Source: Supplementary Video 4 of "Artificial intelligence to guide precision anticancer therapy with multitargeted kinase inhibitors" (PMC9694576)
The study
The authors use a graph neural network to predict how cancer cell lines respond to kinase inhibitors, then test selected drug and cell line pairs by counting live cells over 72 h in culture.

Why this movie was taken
It records one of the tested pairs, human prostate cancer DU 145 cells with AZD6482, a selective PI3Kβ inhibitor, at 10 µM. Cells were seeded in 384-well plates the day before the drug was added. Red marks nuclei (Incucyte Nuclight Red, delivered by lentivirus, with puromycin selection); red nuclei were counted as the measure of cell number. The grey background is a transmitted-light image of the same field. Single panel, IncuCyte S3, 10× objective. The printed clock runs from 0d 0h 0m to 3d 0h 0m; with about 37 distinct frames, the interval is probably about 2 h (not stated). Field 1.75 × 1.29 mm, scale bar 400 µm. The DMSO control is a separate movie. Which of the two repeat experiments this comes from is not stated.

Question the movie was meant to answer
How do the number and appearance of DU 145 cells change, if at all, over three days with AZD6482?

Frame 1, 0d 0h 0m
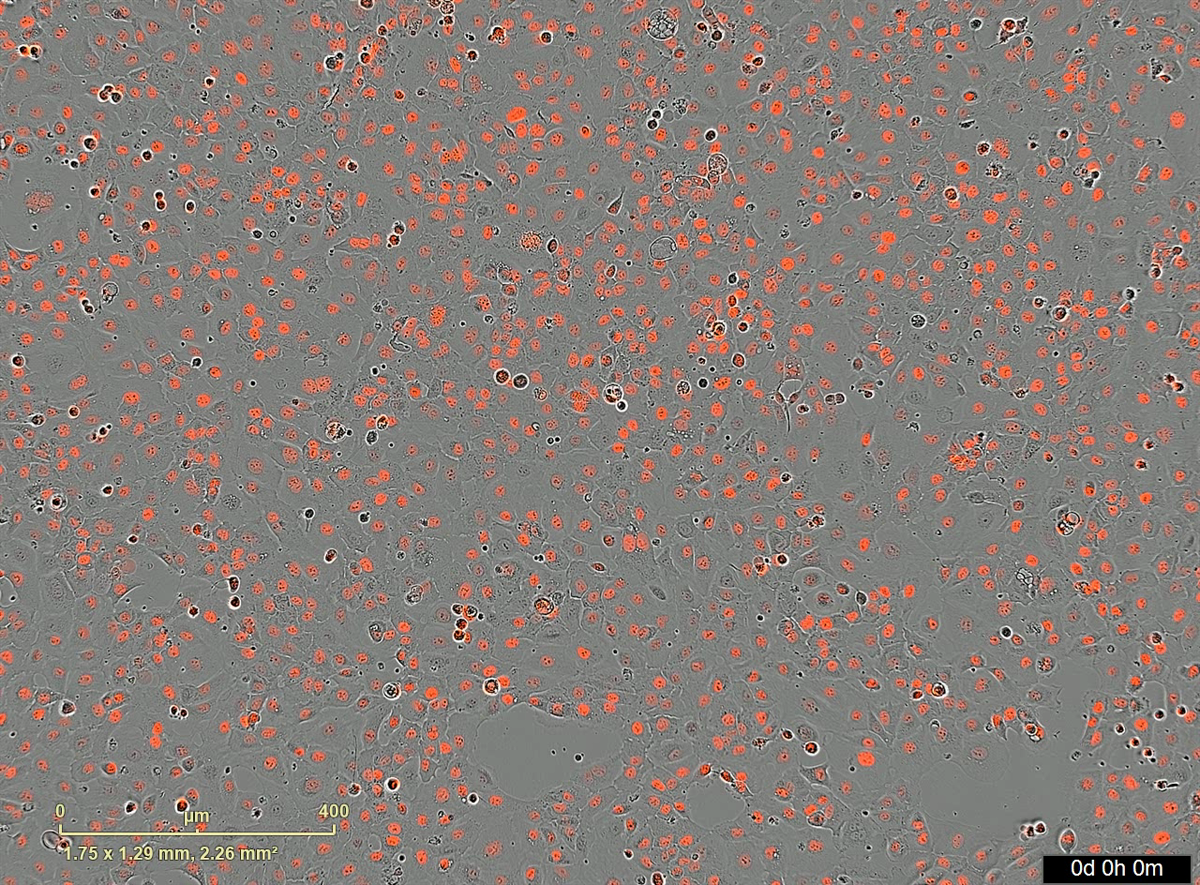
These DU 145 prostate cancer cells form an epithelial sheet that is already nearly confluent, so the drug is meeting an established population with little free space to grow into. Flattened cells touch along most of their borders, leaving only a few bare patches, mainly along the lower edge. Nuclight Red marks the nuclei, many with dark spots that are probably nucleoli. Its brightness differs between cells, probably reflecting uneven lentiviral expression, so faint nuclei could be missed in counts.

In cells generally, PI3K makes the lipid PIP3, which recruits AKT and supports growth, survival and motility, while PTEN removes it. PI3Kβ dependence is best known in PTEN-deficient tumours. DU 145 is generally reported to retain PTEN and to lack functional RB and p53, so blocking this isoform alone may do little. At 10 µM, however, AZD6482 probably also reaches other PI3K isoforms.

The population is uneven at the start. A few cells are very large, with oversized, fragmented or clustered nuclei, suggesting polyploidy or failed division. Many rounded, refractile cells sit on the sheet; some may be in mitosis, but the dark, shrunken or unlabelled ones are more likely dying or dead. At clock zero these probably predate any drug effect, so later death must be judged against this background.

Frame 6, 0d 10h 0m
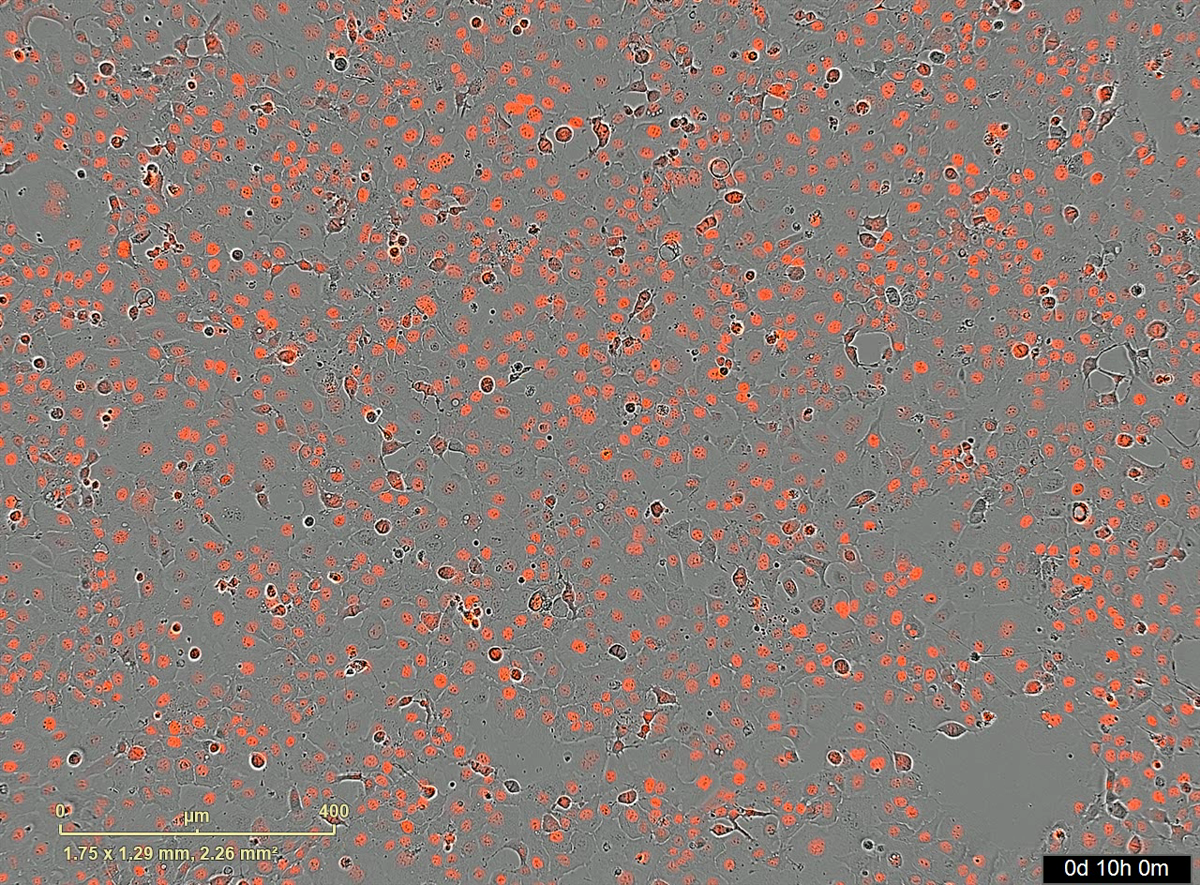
The DU 145 population is starting to grow in the drug while a scattered minority of its cells pulls in. Labelled nuclei hardly increase for the first 4–6 h, then rise to about a fifth above the starting number by 10 h, so division is under way. The lower-central bare patch is shrinking as bordering cells spread into it; the lower-right one stays open.

From about 6 h, and more clearly by 8–10 h, individual cells become compact, thick-edged and angular or spindle-shaped, tethered to neighbours by thin processes. Small gaps with concave edges open between some of them, notably on the right, as expected when cells contract while still attached. Many retracting cells keep Nuclight-labelled nuclei, so they are not clearly dead.

Reduced PI3K signalling could weaken Rac-driven spreading, but refractile cell borders increase at the same hours in the DMSO field, so a response to handling, or rounding for division, is more likely than a drug-specific effect. Most neighbours stay flat.

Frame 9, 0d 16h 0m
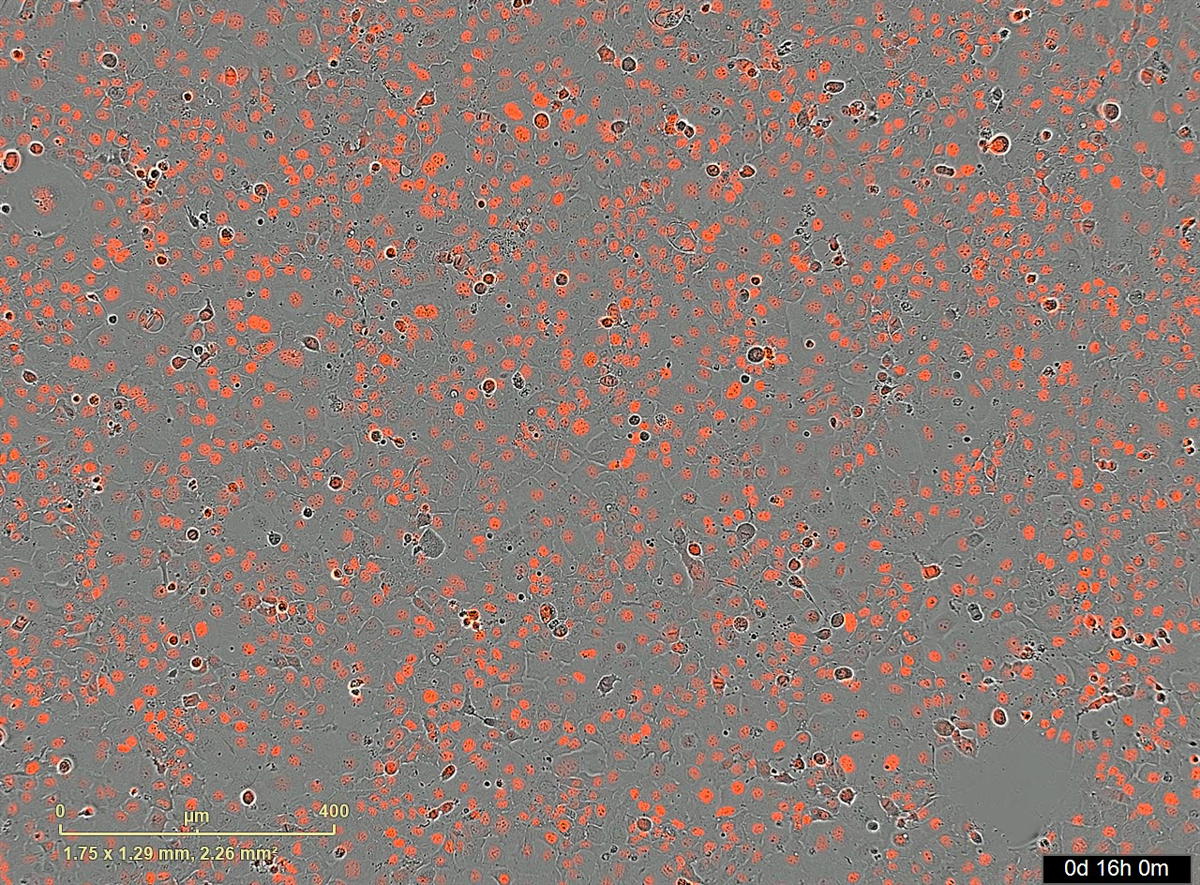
The DU 145 sheet is repairing itself while it grows quickly: the retraction seen around 10 h was largely transient. The concave gaps on the right are mostly gone by 12–14 h, and others that open at 12 h toward the lower left are filled by 16 h, when far fewer angular, tethered cells remain. Neighbours probably spread into these spaces, and some contracted cells may have flattened again, though 2 h steps do not let me follow each one. Spreading and motility therefore persist in the drug, which argues against lost PI3K–Rac signalling as the cause of the retraction.

Labelled nuclei rise by roughly another fifth in these 6 h, the fastest growth so far, so some of the rounding was probably mitotic. The growing population also takes up bare ground: the lower-central patch closes at about 12–14 h, and the lower-right one loses about a third of its area. The giant multinucleate cell at the left edge survives with a smaller footprint, probably squeezed by neighbours. Rounded cells and debris persist without an obvious surge.

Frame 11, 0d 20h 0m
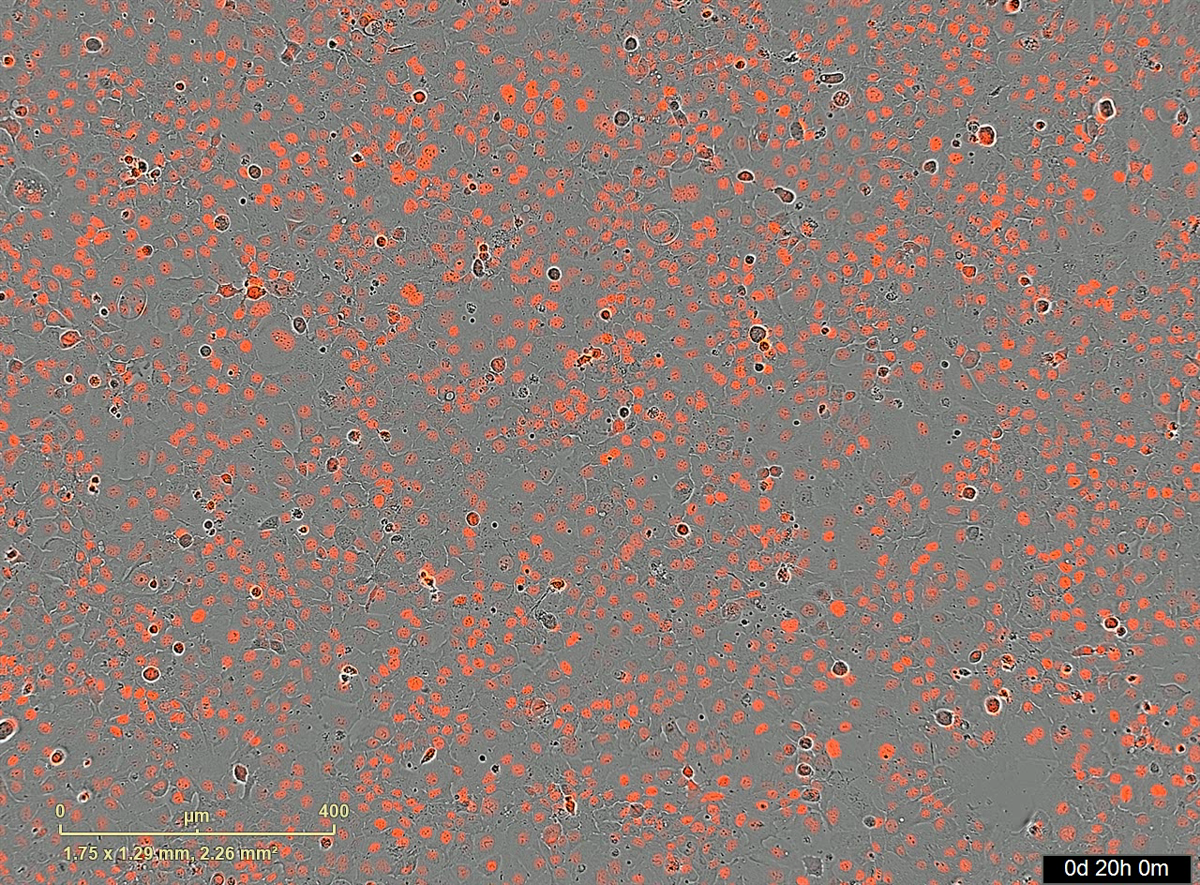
The DU 145 sheet keeps retracting and re-spreading in small patches while growth slows. The angular cells above the lower-right bare patch have largely disappeared by 18 h, when others pull in along the right side. These too have mostly resolved by 20 h, while a small tethered cluster, still labelled with Nuclight, has newly contracted on the left. Such asynchronous, local episodes suggest individual cells disturbing their neighbours, perhaps through death or division, rather than one drug-driven wave.

The lower-right bare patch keeps shrinking, to roughly half its 16 h area by 20 h, and its sharp rim softens. Bordering cells are probably extending thin lamellae into it, so migration continues despite the inhibitor. Labelled nuclei rise by only about 5–7% in these 4 h, as might be expected when free space runs out.

The giant multinucleate cell shrinks sharply and becomes granular and refractile. I earlier attributed its smaller footprint to squeezing, but active contraction, perhaps from stress or early degeneration, now fits better. No general surge in death appears.

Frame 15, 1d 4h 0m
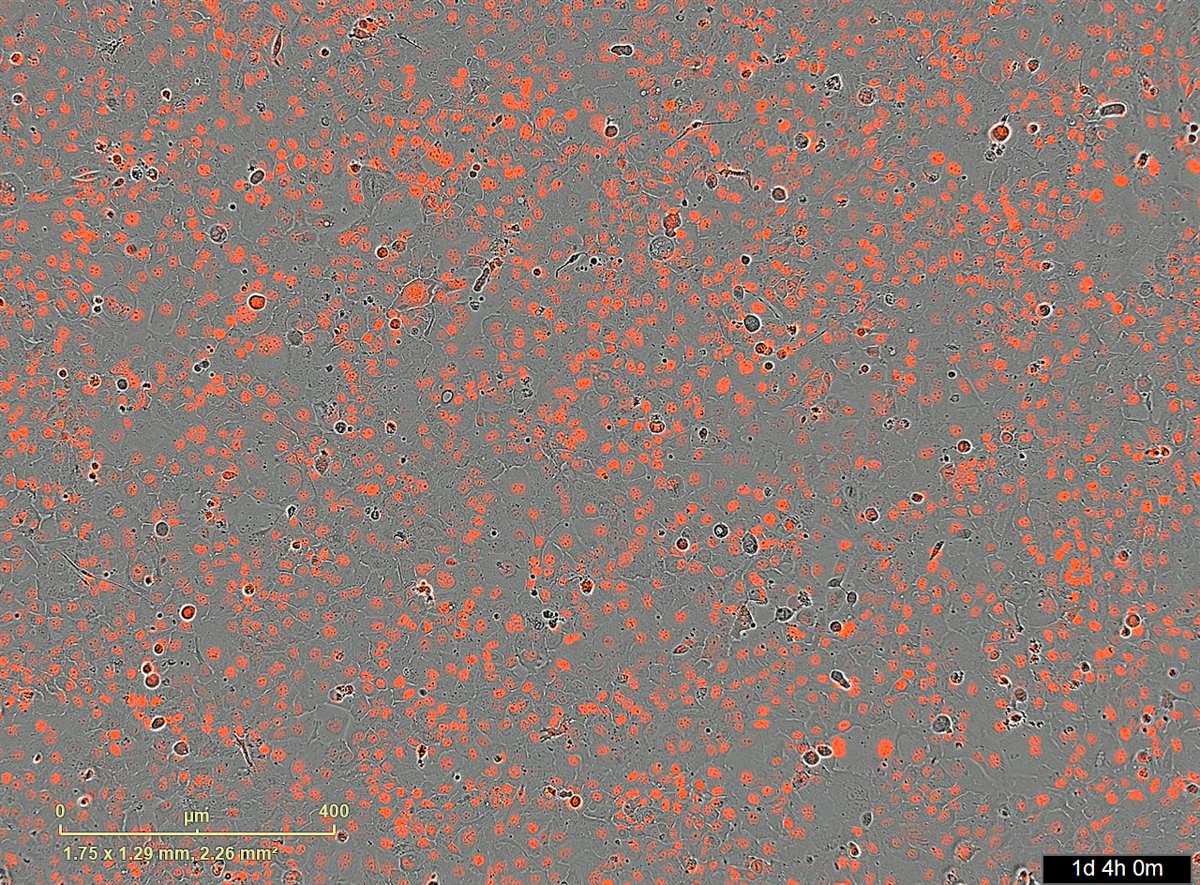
The DU 145 sheet is still closing space faster than scattered cell loss opens it. The lower-right bare patch is now mostly occupied by thin cells and labelled nuclei, with only a small remnant. A round gap that opens at 22 h above centre is gone by 1d 0h, leaving debris and a compact labelled cell beside it. Neighbours probably spread in after a cell retracted or died, so migration is clearly not blocked by the drug. Labelled nuclei increase only about 5% in these 8 h.

Some cells seem to carry very large vacuoles. Beside that gap, a thin-walled ring about 50 µm across, with nuclei showing through it, collapses by 1d 0h to a granular, bubbly body still present at 1d 4h. A similar ring on the left widens to about 50 µm by 1d 2h, with labelled material along one rim, then fades. A swollen vacuole, a cell-in-cell structure or a blister could each look like this.

Contraction continues one cell at a time. A cell with one very large labelled nucleus turns angular and tethered only at 1d 4h, when new spindles and a cluster of dark, poorly labelled cells also appear right of centre.

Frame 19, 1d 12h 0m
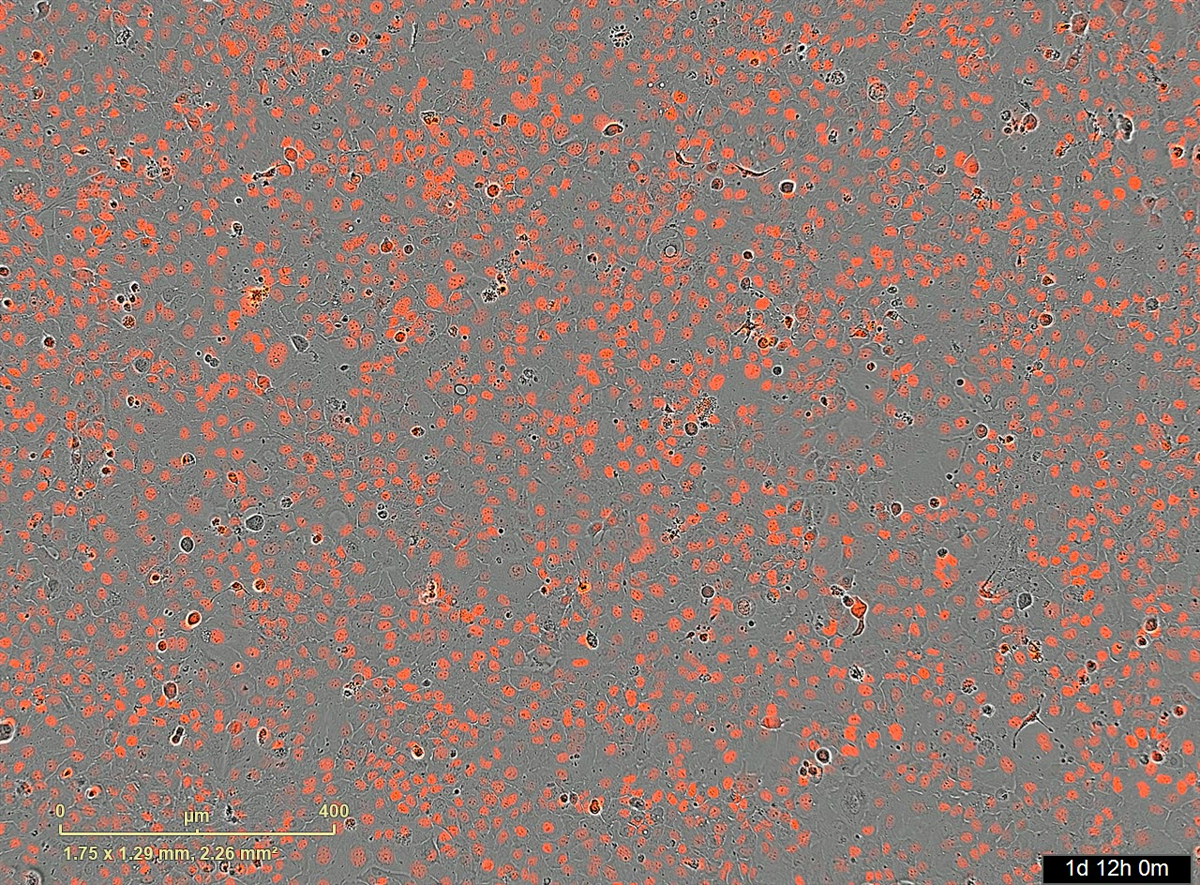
The DU 145 sheet still gains cells, with labelled nuclei up about 6% in 8 h, and contraction proves reversible in some cells and fatal in others. The giant multinucleate cell at the left edge probably flattens again by 1d 8h–10h, though not to its original breadth, and still shows scattered labelled nuclei at 1d 12h, so its contraction was probably not commitment to death. The angular cell with the very large nucleus is compact at 1d 6h and has probably flattened again by 1d 8h.

Other cells do break down. A large rounded, labelled cell left of centre stays round from 1d 4h to 1d 10h, then is a granular, fragmented body at 1d 12h. Such a delay fits arrested mitosis followed by death, or slow apoptosis; chromosomes are not resolved well enough to choose. Several unlabelled round cells also sit unchanged for these 8 h, so they are probably dead or dying.

Above centre, the bubbly body opens by 1d 8h into a thin-walled ring with a small refractile sphere inside. In known entosis an engulfed cell shrinks inside a growing vacuole (PMC10907354), but a large vacuole alone is possible.

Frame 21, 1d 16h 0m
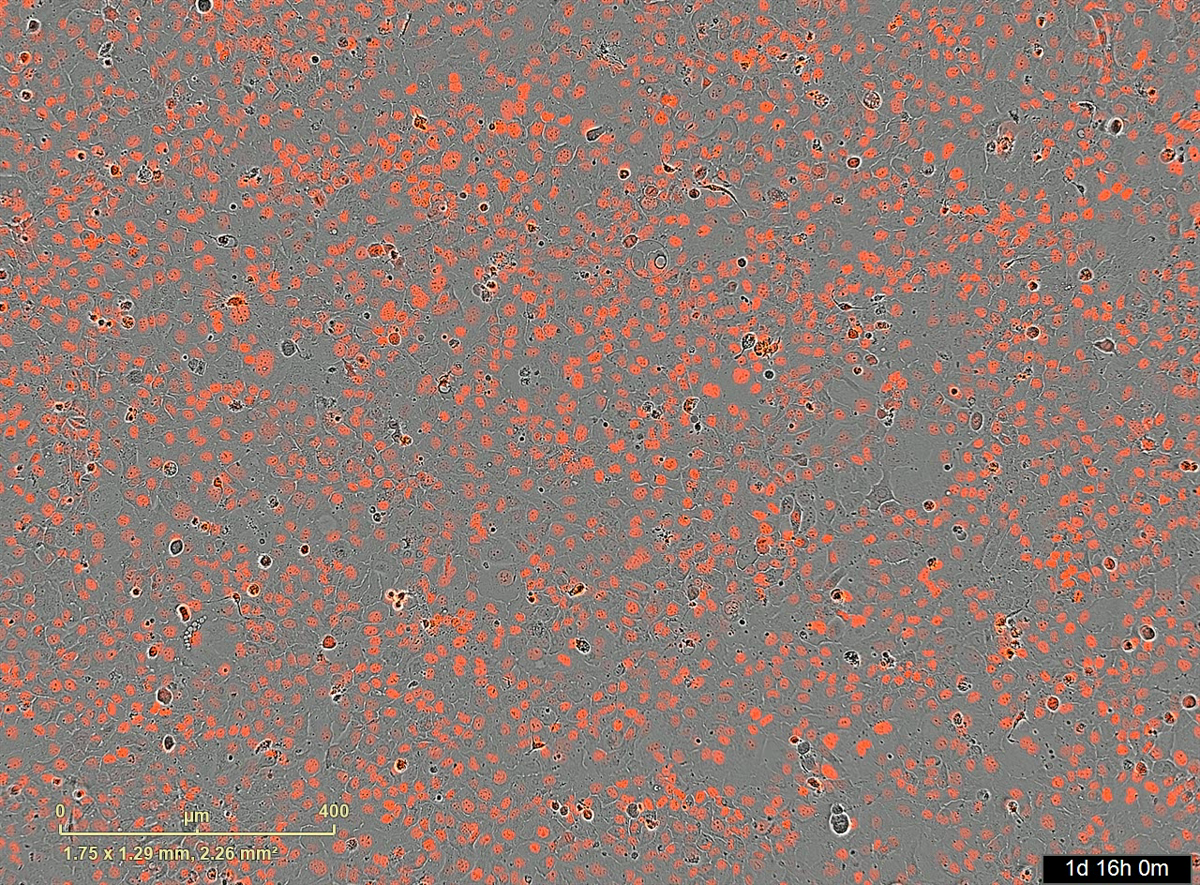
The DU 145 sheet keeps carrying remains that it does not clear. Below and left of centre, a cluster of refractile, Nuclight-labelled bodies stretches out by 1d 14h and is three separate bodies by 1d 16h. A cluster like this has sat in the same neighbourhood since the start, so this is more likely old dead cells being rearranged by moving neighbours than a fresh apoptosis. Such corpses keep their label for a long time and would still be counted.

Near the lower edge, a broad, granular cell with little label rounds up by 1d 14h and remains compact and lobed at 1d 16h, so this large cell may be detaching. The angular labelled cell above it is no longer tethered by 1d 14h; it probably flattened, although death is possible. Another angular cell to its right stays tethered throughout, so contraction can last for hours without ending in break-up.

Above centre, the refractile sphere still lies inside its thin-walled ring, as it has since 1d 8h, which suggests an engulfed body or a stable vacuole. Labelled nuclei rise only about 2%, and the sheet stays nearly continuous, so there is still no visible population-wide collapse.

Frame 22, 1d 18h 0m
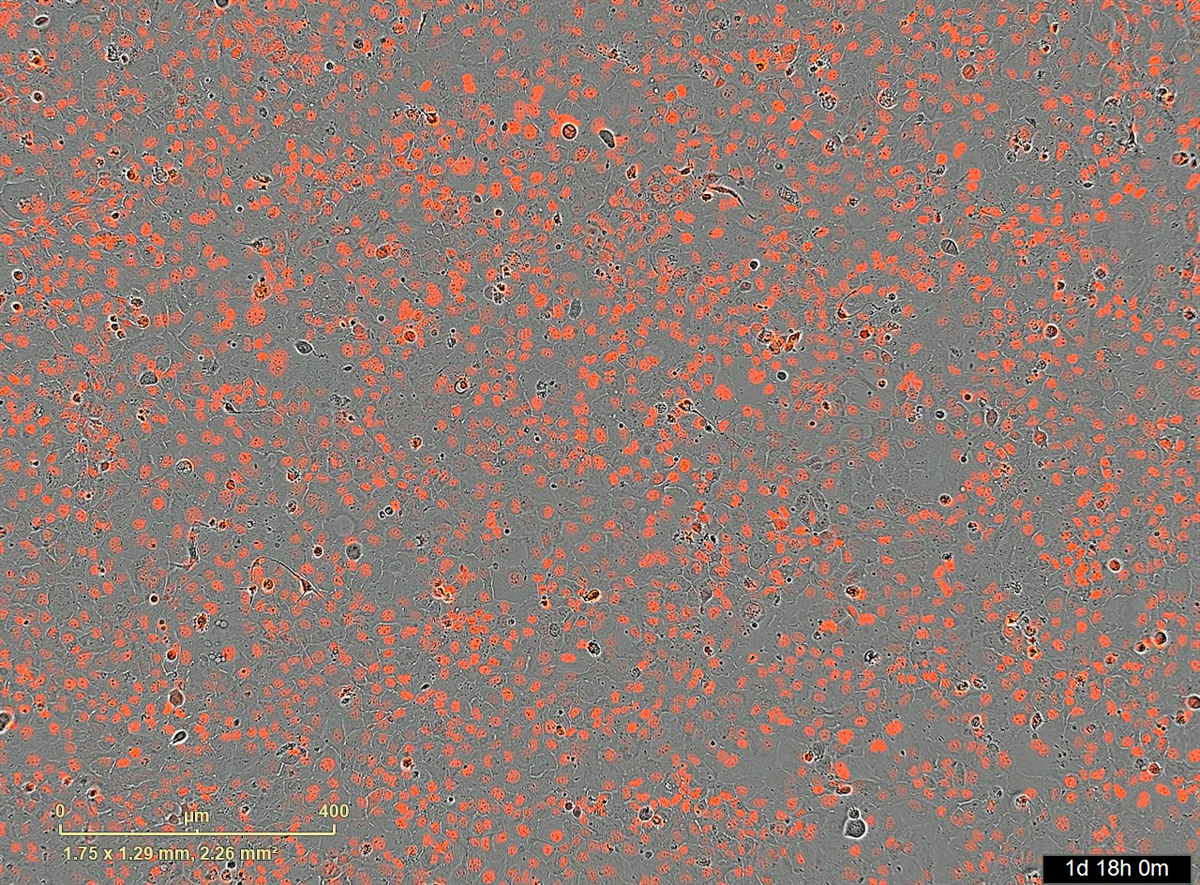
The DU 145 sheet keeps moving its dead remains about while individual cells contract. The old cluster of labelled bodies below and left of centre shifts by about 50 µm and closes up again, as expected if loosely attached corpses are carried by neighbours moving beneath them.

Contraction appears in new cells: left of centre, one pulls into an angular body trailing a long, curved process, and a spindle-shaped cell appears nearby. Above centre, a labelled cell rounds up, fitting either mitotic entry or early death. The large cell near the lower edge stays rounded, with no sign of re-spreading.

The ring-shaped compartment above centre has collapsed to a small, folded remnant, and the sphere inside it is gone. A vacuole that emptied or ruptured could explain this, as could final digestion of engulfed material; nothing here reports lysosomes or membranes.

Labelled nuclei are essentially unchanged in number and cell contacts mostly intact, so widespread killing is still not evident.

